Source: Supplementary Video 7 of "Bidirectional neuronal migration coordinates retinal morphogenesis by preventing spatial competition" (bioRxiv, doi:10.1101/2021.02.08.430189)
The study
The authors film newly born photoreceptors and dividing progenitor cells in the growing retina of living zebrafish embryos, and disturb the cytoskeleton to ask how the movements of the two cell types are coordinated in the same tissue.

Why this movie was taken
It follows progenitor cells in embryos treated with 25 µM colcemid, a drug that depolymerises microtubules, added at 36 hours post fertilisation for live imaging. Yellow is hsp70:H2B-RFP, a heat-shock-driven histone label showing nuclei and chromatin. Magenta is Tg(crx:gap-CFP), a membrane label for photoreceptors. Blue and white dots mark progenitor cells being followed. The file has two parts with title cards; part 2 is described as an area where photoreceptors had not yet emerged. No untreated control is listed. Drug-treated embryos were imaged by spinning disk confocal, one stack every 15 min, at 32 °C. The printed clock is hours:minutes and may restart in part 2. Scale bar 10 µm.

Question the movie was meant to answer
In colcemid-treated retina, how do progenitor nuclei move, where do they divide, and does this differ between the two areas?

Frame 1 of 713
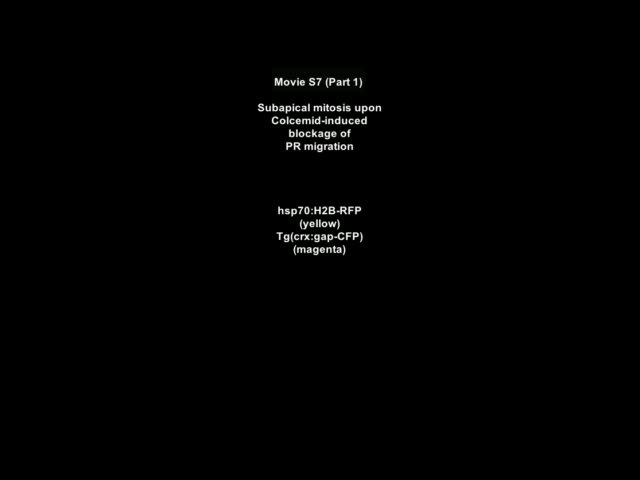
The system is the zebrafish retinal neuroepithelium, a pseudostratified sheet in which each progenitor stretches from the apical surface, facing the pigment epithelium, to the basal lamina. From other work, progenitor nuclei occupy different depths during interphase, move apically in G2 and round up to divide at the apical surface. In zebrafish retina this final movement relies mainly on actomyosin rather than microtubules. Newborn photoreceptors also occupy the apical zone. They make a temporary basal excursion, which is known to involve stabilised microtubules, before returning to form the photoreceptor layer. That detour could keep the apical surface clear for mitosis.

Colcemid should strip away the microtubules and, as the card says, block photoreceptor migration. H2B-RFP will report progenitor nuclear position and chromatin condensation, while crx:gap-CFP will show where photoreceptors sit. If crowding matters, divisions should shift below the surface mainly where photoreceptors have accumulated, which is why an area without them is useful. Colcemid also disables spindles, so condensed chromatin may mark arrested mitosis rather than completed division.

This frame is only the title card. It announces subapical mitosis, but no cell is visible yet, so the tissue's state and that claim remain to be tested.

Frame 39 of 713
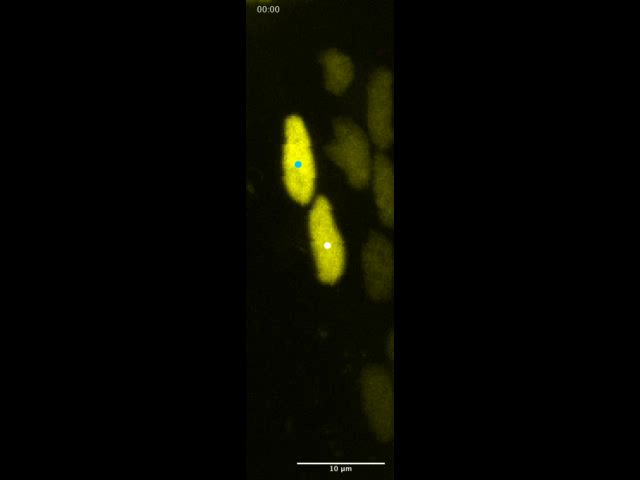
Both tracked progenitors are in interphase at the start of the recording. Their H2B-RFP is spread evenly through smooth-edged nuclei with no condensed chromosomes, so neither has entered mitosis. Each nucleus is about 10 µm long and under 4 µm wide, a shape probably imposed by neighbours packed around these thin columnar cells, many of them unlabelled here. The two lie almost end to end along the apicobasal axis, the staggered arrangement expected of a pseudostratified epithelium. Their similarly strong H2B-RFP could mean they are sisters, but it could also just reflect similar expression; the dimmer neighbours need not be in another cell-cycle phase.

The apical surface probably lies just beyond the uppermost dim nucleus, where a separate H2B-RFP signal, perhaps of the outer tissue, barely enters the field, though no membrane outlines the boundary yet. crx:gap-CFP is barely detectable, so photoreceptor crowding is not evident at this point. With only one time point, colcemid's effect on nuclear movement cannot be judged; these positions are the baseline.

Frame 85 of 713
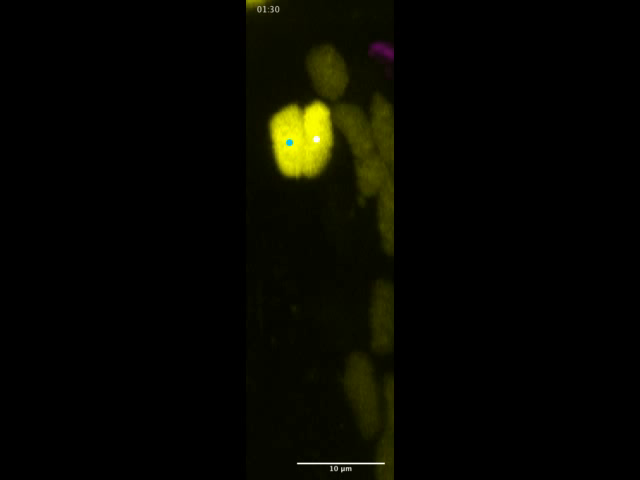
The deeper tracked progenitor nucleus makes a rapid apical run under colcemid. It barely advances for the first hour, then rises about 10 µm in 30 minutes, with most of that in the last 15, and ends beside its partner. The partner only shifts back and forth by 2-3 µm. Basal neighbours do not rise with the runner, so tissue drift cannot explain the run.

The speed resembles a G2 ascent, which in this retina is driven mainly by actomyosin. However, H2B-RFP stays even and smooth-edged and the nucleus halts beneath another one, so displacement during interphase is at least as likely; in other work, interphase nuclei in colcemid-treated retina show a slightly broader range of speeds (PMC2791877). The run also does not yet prove that microtubules are dispensable, because in that study the drug took 2-3 hours to abolish microtubule growth, and the delay between treatment and this recording is not given. Both nuclei have become shorter and somewhat broader, which without condensation is not mitotic rounding.

The crx:gap-CFP patch beyond the uppermost nucleus supports the apical orientation assumed earlier. It comes and goes, so it does not yet show photoreceptors accumulating. Both nuclei still lie beneath another nucleus; where they will divide is undecided.

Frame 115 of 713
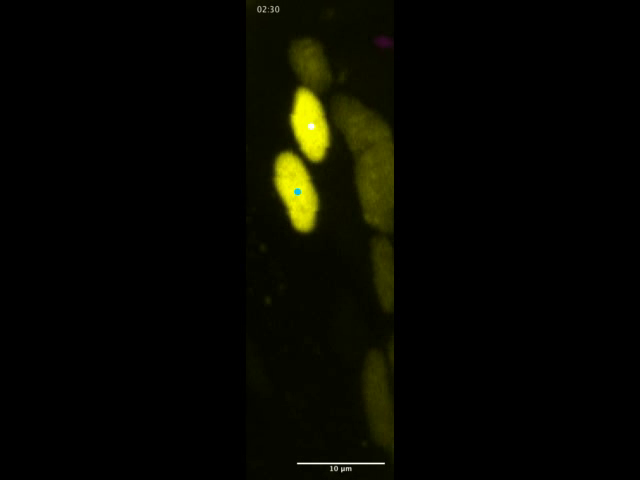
The two tracked progenitor nuclei stop sharing one level and stack end to end again, mostly because one slides back toward the basal side. It sinks about 5-6 µm between 01:45 and 02:30, fastest around 02:00-02:15. Its partner first advances about 2 µm, then stalls beneath the dimmer, more apical nucleus. Neighbours do not sink together, so this is a local exchange of places rather than tissue drift.

Such back-and-forth displacement is typical of interphase nuclei, which in other work on this retina move largely at random (PMC2791877). Here the advancing partner may have wedged the other downward, but active pulling cannot be excluded. Microtubules may be unnecessary for this, if the drug has acted fully by now.

Both nuclei remain elongated, about 8-9 µm by 4 µm, with even H2B-RFP, so neither has rounded up or entered mitosis an hour after the run. That fits interphase jostling better than a premitotic ascent. The crx:gap-CFP patch still only fluctuates, so photoreceptor crowding remains unseen.

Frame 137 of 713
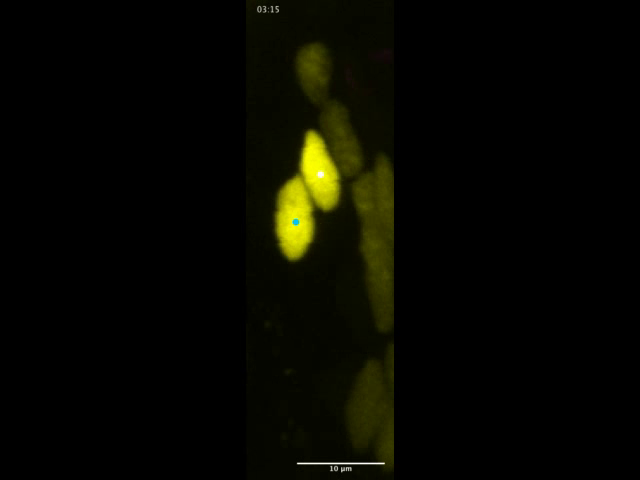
Both tracked progenitor nuclei now drift basally, away from the apical zone, as expected of interphase nuclei that are not yet committed to divide. The more apical one sinks about 5.5 µm in 45 minutes, fastest between 02:45 and 03:00. The deeper one sinks about 3.5 µm, then nearly stalls in the last 15 minutes, so the first slides down beside it and they partly overlap in depth again. Some labelled neighbours shift by 1-2 µm, so tissue motion may contribute, but it cannot explain the whole descent.

A dimmer nucleus now lies alongside and apical to the pair, and the upper tracked nucleus has tapered at its apical end. Squeezing by neighbours, many unlabelled, could shape and displace it, though no pushing is resolved.

Both nuclei keep even H2B-RFP and neither is in mitosis. The crx:gap-CFP signal brightens briefly, then nearly disappears, so it does not show photoreceptors filling the vacated space.

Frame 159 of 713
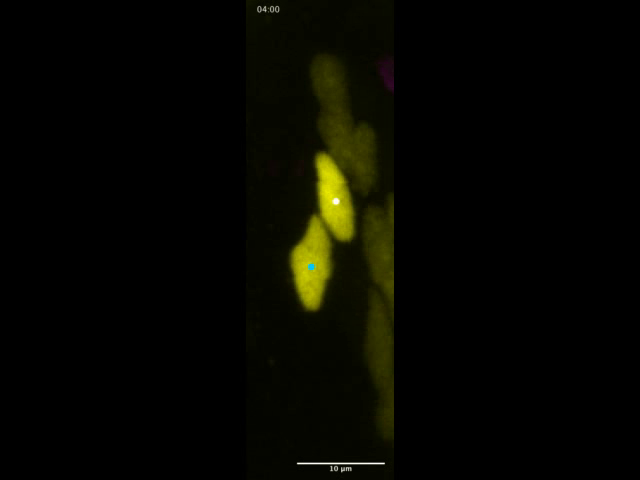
Both tracked progenitor nuclei keep drifting basally in interphase, now at different times. The deeper one resumes its descent, sinking about 5 µm in 45 minutes and fastest between 03:30 and 03:45. The upper one holds its depth at first, then follows by about 3 µm. Apical neighbours drop by roughly 1-1.5 µm during that same fast step and the pair shifts sideways together, so tissue motion accounts for much of the upper nucleus's descent but less of the deeper one's.

Both nuclei lengthen slightly, and the deeper one tapers at its apical end where it meets its partner. This fits soft nuclei squeezing through a crowded layer and probably being pushed passively, which would not need microtubules. Even H2B-RFP shows neither has entered mitosis.

A compact crx:gap-CFP patch returns near the apical side and persists over the last two time points. It could be a photoreceptor, but it lies to one side of the tracked cells, so it does not show that photoreceptors block their route.

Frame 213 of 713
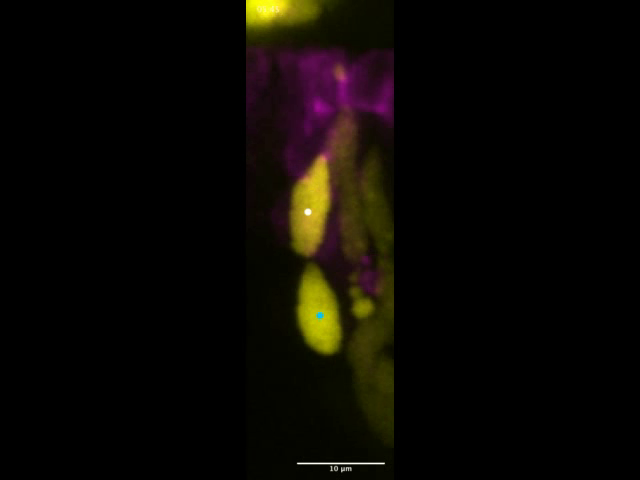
The tracked progenitors are now visibly beneath photoreceptors. By 05:30 crx:gap-CFP outlines membranes filling the apical zone under a flat boundary, probably the apical surface, and reaching the upper nucleus, whose apical end is tapered against them. This supports the crowding idea and updates my earlier notes, although rising reporter expression and a shifted imaging plane could have revealed cells already there.

Both nuclei rise about 3 µm until 04:30, then sink, the deeper one dropping nearly 5 µm in 15 minutes. Outer tissue enters view by 05:00, so drift may contribute to the descent. Between 05:30 and 05:45 the boundary and deeper nucleus hold still while the upper nucleus climbs about 4 µm, so that movement is real. Its tip remains about 12 µm below the boundary, and H2B-RFP is even in both nuclei: neither is in mitosis.

Beside them, a cluster of round H2B-RFP bodies with crx:gap-CFP material appears at 04:30 and moves basally. It is probably a dying cell's fragments; whether colcemid killed it or a neighbour carries them is unknown.

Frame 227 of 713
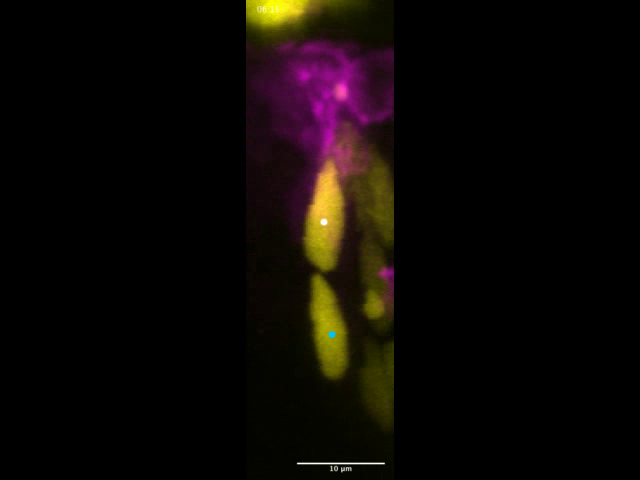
The two progenitors stay in interphase beneath the photoreceptors, and the upper nucleus does not sustain its recent climb. Its centre sinks about 2.5 µm by 06:00, then regains about half of that by 06:15, while the deeper nucleus sinks steadily by about 2 µm in total. The apical boundary does not descend with them, and their contact at 06:00 is followed by separation, so they probably still jostle individually rather than migrate to divide.

Both nuclei lengthen by about 1.5 µm, and the deeper one slims, the opposite of mitotic rounding; H2B-RFP remains even. Lateral squeezing is the likely cause, though the imaging plane also shifts somewhat.

Photoreceptor membranes show more clearly as rounded outlines, with a crx:gap-CFP strand narrowing down to the upper nucleus's pointed tip, still about 13 µm below the boundary. The crowding idea fits, but blockage is untested until this cell attempts mitosis. The label also overlaps that nucleus's apical half, so overlying photoreceptor membrane or weak crx expression by this cell are both possible.

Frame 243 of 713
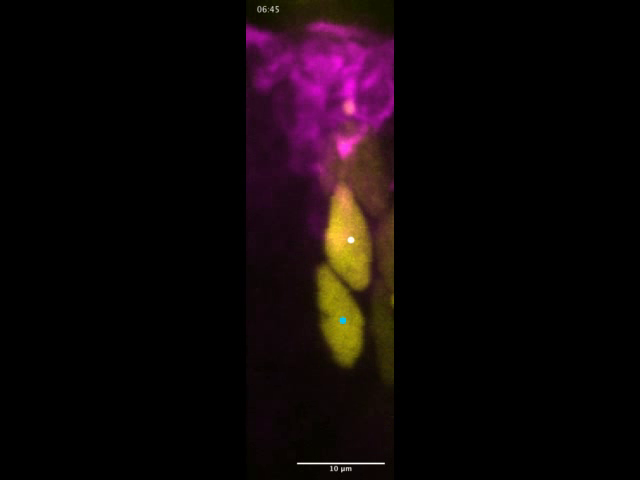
The two progenitors remain in interphase and trade ground in turn, ending up partly side by side rather than end to end. The deeper nucleus first rises about 2 µm by 06:30 while the upper one holds its depth. The upper nucleus then sinks about 2 µm and slides sideways by 06:45, while the deeper one barely moves. Their facing ends flatten into one oblique contact, and the upper nucleus broadens slightly. This looks like soft nuclei being wedged together by crowding. H2B-RFP stays even, so the broadening is not mitotic rounding.

The crx:gap-CFP zone now spans more depth, and the upper nucleus's tip lies about 18 µm below the apical boundary, up from 13 µm. Less than 3 µm of that is the nucleus sinking; the rest comes from the boundary itself lying about 2 µm farther out as the outer tissue fades from view, so a shifted imaging plane probably accounts for much of it. Photoreceptors packing this zone could still be displacing the nucleus basally, since a compact H2B-RFP body among them sinks by nearly the same amount at the same step. Blockage remains untested because neither cell has yet tried to divide.

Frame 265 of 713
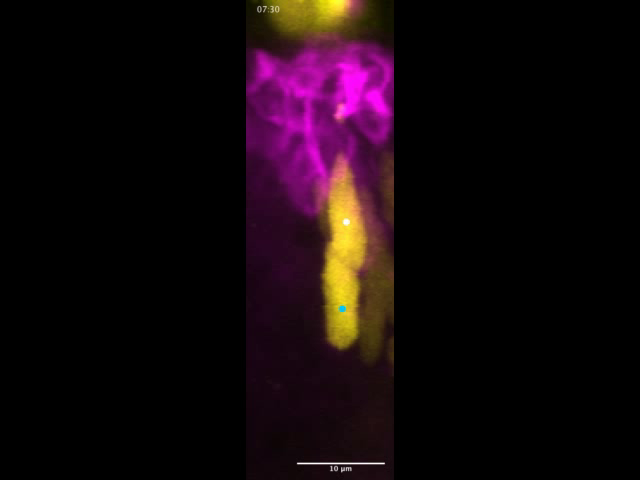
The tracked progenitors reverse and climb together toward the photoreceptors, still in interphase. Both sink about 2 µm by 07:00. The upper nucleus then rises about 2 µm in each of the next two steps, while the deeper one rises less than 1 µm and then nearly 3 µm. In the last step the apical boundary shifts basally while both nuclei go up, so whole-tissue drift cannot explain the rise. The gap from the upper tip to the boundary first widens to about 20 µm, then narrows to 13 µm.

The upper nucleus lengthens from about 11 to 13 µm as its pointed tip advances alongside a crx:gap-CFP strand, and the deeper one slims. Both are probably squeezing through a tight space, pulled by actomyosin or pushed by neighbours. This could begin a G2 ascent, but earlier climbs reversed. H2B-RFP brightens in both without condensing, so it does not indicate mitosis, and outer nuclei entering view suggest the plane has shifted. The retreat to 18 µm in my last note was therefore reversible, not evidence of steady packing.

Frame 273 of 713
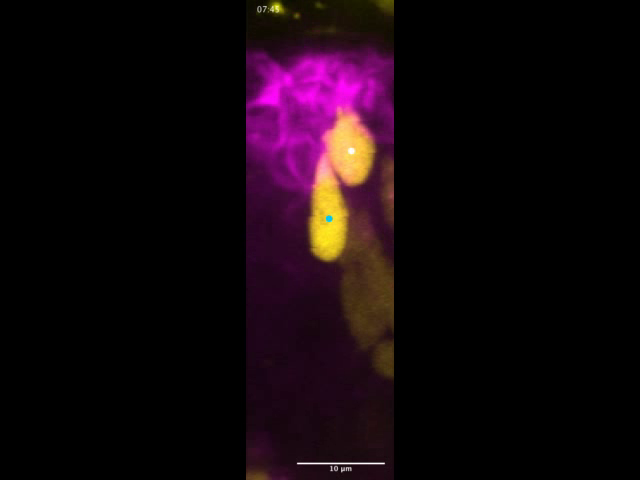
Both progenitor nuclei now surge apically together, turning the gentle climb of the last half hour into the fastest movement of the pair so far. In 15 minutes the upper nucleus's centre rises about 8 µm and the deeper one's about 10 µm. The apical boundary stays put or shifts slightly basally, and the dim neighbours move far less, so tissue drift cannot explain the run. Its speed and direction strengthen the G2 reading, probably powered by actomyosin, and argue that microtubules are dispensable if colcemid acted fully. Their synchrony fits sisters.

The upper nucleus enters the crx:gap-CFP zone, its tip about 7 µm below the boundary. It shortens from about 13 to 9 µm and widens to over 5 µm, which could be early rounding or relief from lateral squeezing. The deeper nucleus stays elongated, its tapered tip wedged between its partner and photoreceptor membranes. H2B-RFP remains uncondensed in both, so mitosis has not visibly begun; whether photoreceptors stop them here is about to be tested.

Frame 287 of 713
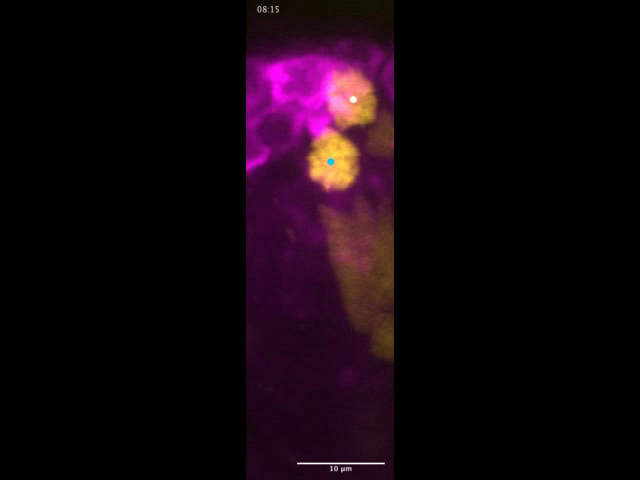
Both progenitors enter mitosis, the upper one first, which confirms that the final surge was a G2 ascent. By 08:00 the upper nucleus has turned lumpy with dark gaps in its H2B-RFP, and it is pinched at the waist as though squeezing between photoreceptors. The deeper one is still smooth and tapered then, but by 08:15 its chromatin is also clumped and it has rounded from about 10 to 7 µm long. Both look like prophase or early prometaphase, and their near-synchrony still fits sisters.

The nuclei slow as they condense, rising 3-5 µm and then about 2 µm. The upper one nearly reaches the apical boundary, its top about 2 µm below. The deeper one rounds up with its centre about 12 µm below, under dense crx:gap-CFP membrane. This is the first subapical mitotic entry here and fits photoreceptor blockage, though its partner just above could also obstruct it. Neither has divided, and colcemid may prevent spindle assembly.

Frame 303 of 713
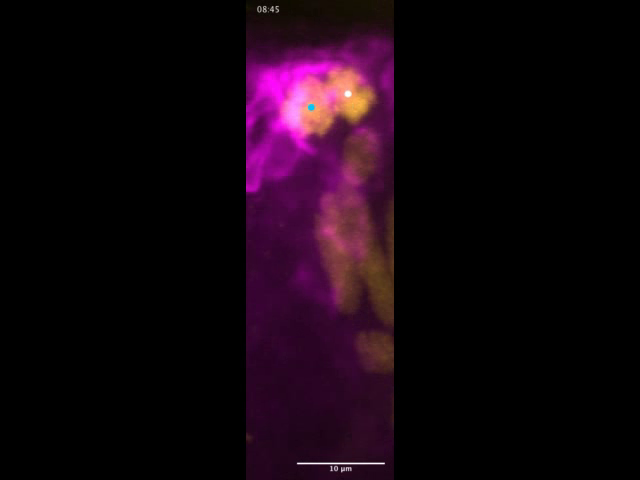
The deeper progenitor keeps climbing after its chromatin has condensed, so its mitotic entry about 12 µm down was not a final stop. Its centre rises nearly 4 µm by 08:30 and another 2.5 µm by 08:45, sliding about 2 µm sideways past its partner, which moves less than 1 µm. The apical boundary and the rounded basal neighbour do not rise with it, so this is movement of the cell itself, probably driven by actomyosin or by its rounding cortex pulling on the apical attachment.

Its chromatin now lies within about 2 µm of the boundary, nestled among crx:gap-CFP membranes. My reading of blockage therefore needs correcting: photoreceptors, or the partner above, may have delayed this cell but did not hold it subapically.

Both cells retain clumped H2B-RFP without a clear metaphase plate or separating chromosomes. That fits prometaphase without a working spindle, but 30-45 minutes of condensation is too short to establish colcemid arrest.

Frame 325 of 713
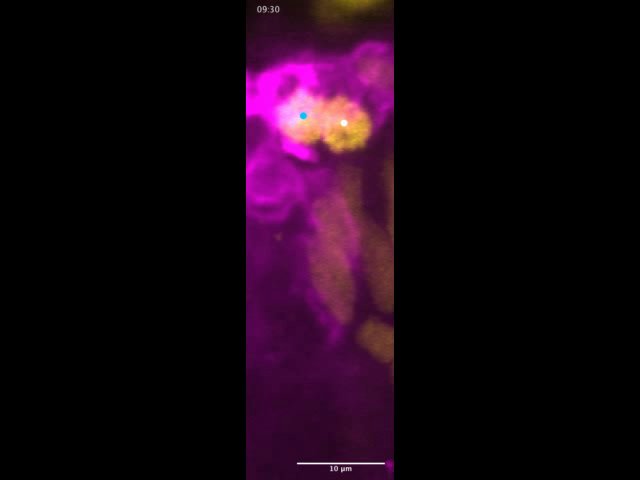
Both progenitors are now probably arrested in mitosis and are losing ground at the apical surface. H2B-RFP has stayed clumped for 75-90 minutes without a lasting metaphase plate or separating chromosomes. Mitosis in this retina normally takes about half an hour (PMC3814721), so colcemid's block of spindle assembly is now the likely explanation, and the drug appears effective.

The cells settle side by side by 09:00, then both drop about 2 µm. Basal nuclei shift by only about 1 µm in that step and the apical boundary by less, so tissue drift explains only part of it. By 09:30 those nuclei rise while the cell farther from the brightest photoreceptor membranes sinks almost another 1 µm, so its displacement is real.

Rounded crx:gap-CFP outlines now lie between both cells and the apical boundary, leaving gaps of roughly 3 and 6 µm. Photoreceptors are probably crowding arrested cells away from the surface, though a plane shift could exaggerate this. My last note therefore needs qualifying: photoreceptors did not prevent arrival, but may prevent the cells from staying.

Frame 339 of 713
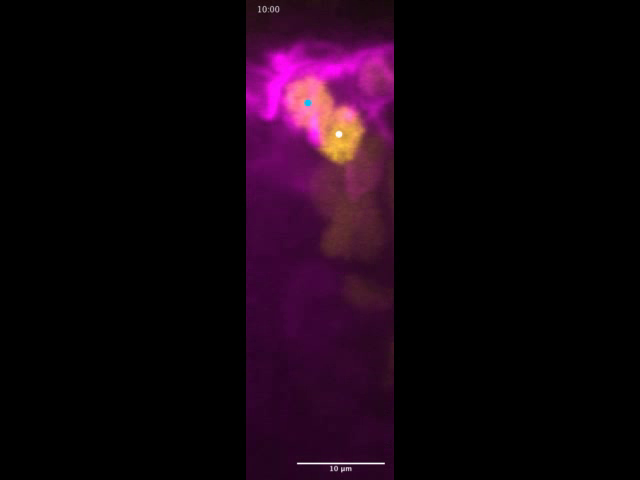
Colcemid-treated progenitors remain stuck in mitosis and are being rearranged beneath the photoreceptors. Neither shows separating chromosomes 105-120 minutes after condensation, which strengthens the arrest reading. By 10:00 their compact H2B-RFP masses look somewhat smoother. That could be early decondensation, but weaker focus is as likely, because basal nuclei and a photoreceptor clearly outlined by crx:gap-CFP at 09:45 also fade.

The pair tilts from side by side to oblique. One cell sinks about 1.5 µm by 09:45 while the basal rounded nucleus rises, so tissue drift cannot explain its descent, and it then nearly stalls. Its top is now roughly 7 µm below the apical boundary. Its partner rises about 1.5 µm, mostly in the last step, but the boundary above it shifts similarly, leaving a gap near 3 µm.

Photoreceptor membrane lies above both cells and also in the cleft between them, so crowding is probably wedging the pair apart, though one arrested cell may simply be displacing the other.

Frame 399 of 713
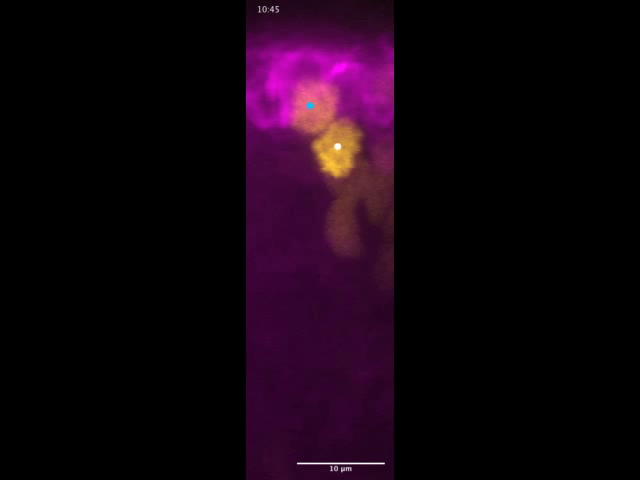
Part 1 ends on a held frame at 10:45, with both progenitors still undivided. The deeper one is displaced to the basal edge of the photoreceptor zone. Its chromatin sinks nearly 1 µm in each of the first two steps, then stalls, leaving its top about 8 µm below the apical boundary. Its partner dips about 1 µm and recovers, and now sits about 3-4 µm below, enclosed by crx:gap-CFP outlines.

The deeper cell's compact, scalloped H2B-RFP shows persistent condensation about 2.5 hours after mitotic entry, arguing against the decondensation I raised and strengthening the case for colcemid arrest. The partner's smoother, dimmer mass could reflect focus or mitotic slippage.

The crx:gap-CFP strip between the pair disappears and their chromatin masses abut, yet the deeper cell still sinks, so my wedging explanation looks weaker. Broader photoreceptor crowding, or pushing by its partner, is more likely. Thus both cells reached the surface region apparently without microtubules but did not keep their place there.

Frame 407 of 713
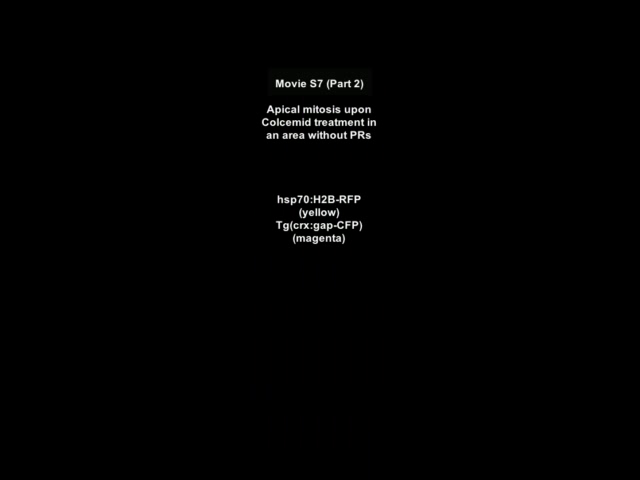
The comparison now moves to colcemid-treated retina where photoreceptors have not yet emerged, but no cells are visible: this is the title card for part 2, and its claim of apical mitosis remains to be tested.

The contrast matters because part 1 could not separate two explanations for mitotic progenitors sinking below the surface. Photoreceptors trapped apically might push them away, or colcemid itself, through prolonged arrest or weakened apical anchorage, might make them lose their place. In other work on this retina, progenitors arrested by a similar dose of colcemid stayed at the apical side (PMC2791877), which already makes a pure drug effect less likely. Both areas here receive the drug, so if progenitors condense their chromatin without dividing but stay against the apical boundary, crowding becomes more likely still. If they sink anyway, crowding is not needed.

The test is imperfect. An area without photoreceptors is probably developmentally younger and may differ in other ways, and weak crx:gap-CFP could miss newborn photoreceptors whose reporter has not accumulated.

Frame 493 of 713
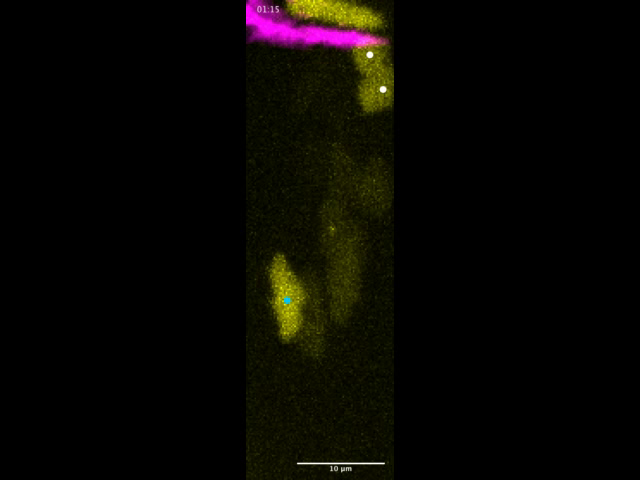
With its apical side free of photoreceptors, a progenitor nucleus runs straight to the surface under colcemid and probably divides there. It rises about 18 µm in the first 45 minutes, without a pause and far more than the boundary shifts, and turns from elongated to broadly rounded against the apical boundary. This fits a G2 ascent and mitotic rounding, probably driven by actomyosin. By 01:15 two tracked H2B-RFP bodies, joined at a notch and about 4 µm apart, lie there one above the other, probably daughters. Separating chromosomes are not resolved, so a lobed nucleus after mitotic slippage remains possible.

If this is a division, only about half an hour separates rounding from two bodies, which is a normal mitotic duration in this retina (PMC3814721) and qualifies my assumption of a complete spindle block: microtubule loss may be incomplete here, and so its dispensability for the run is unproven.

The thin crx:gap-CFP sheet probably belongs to the overlying pigment epithelium; no rounded photoreceptor outlines lie beneath it. The second progenitor sinks about 4 µm, then rises about 6 µm with even H2B-RFP, against its dim neighbours' smaller shifts, as expected of interphase jostling.

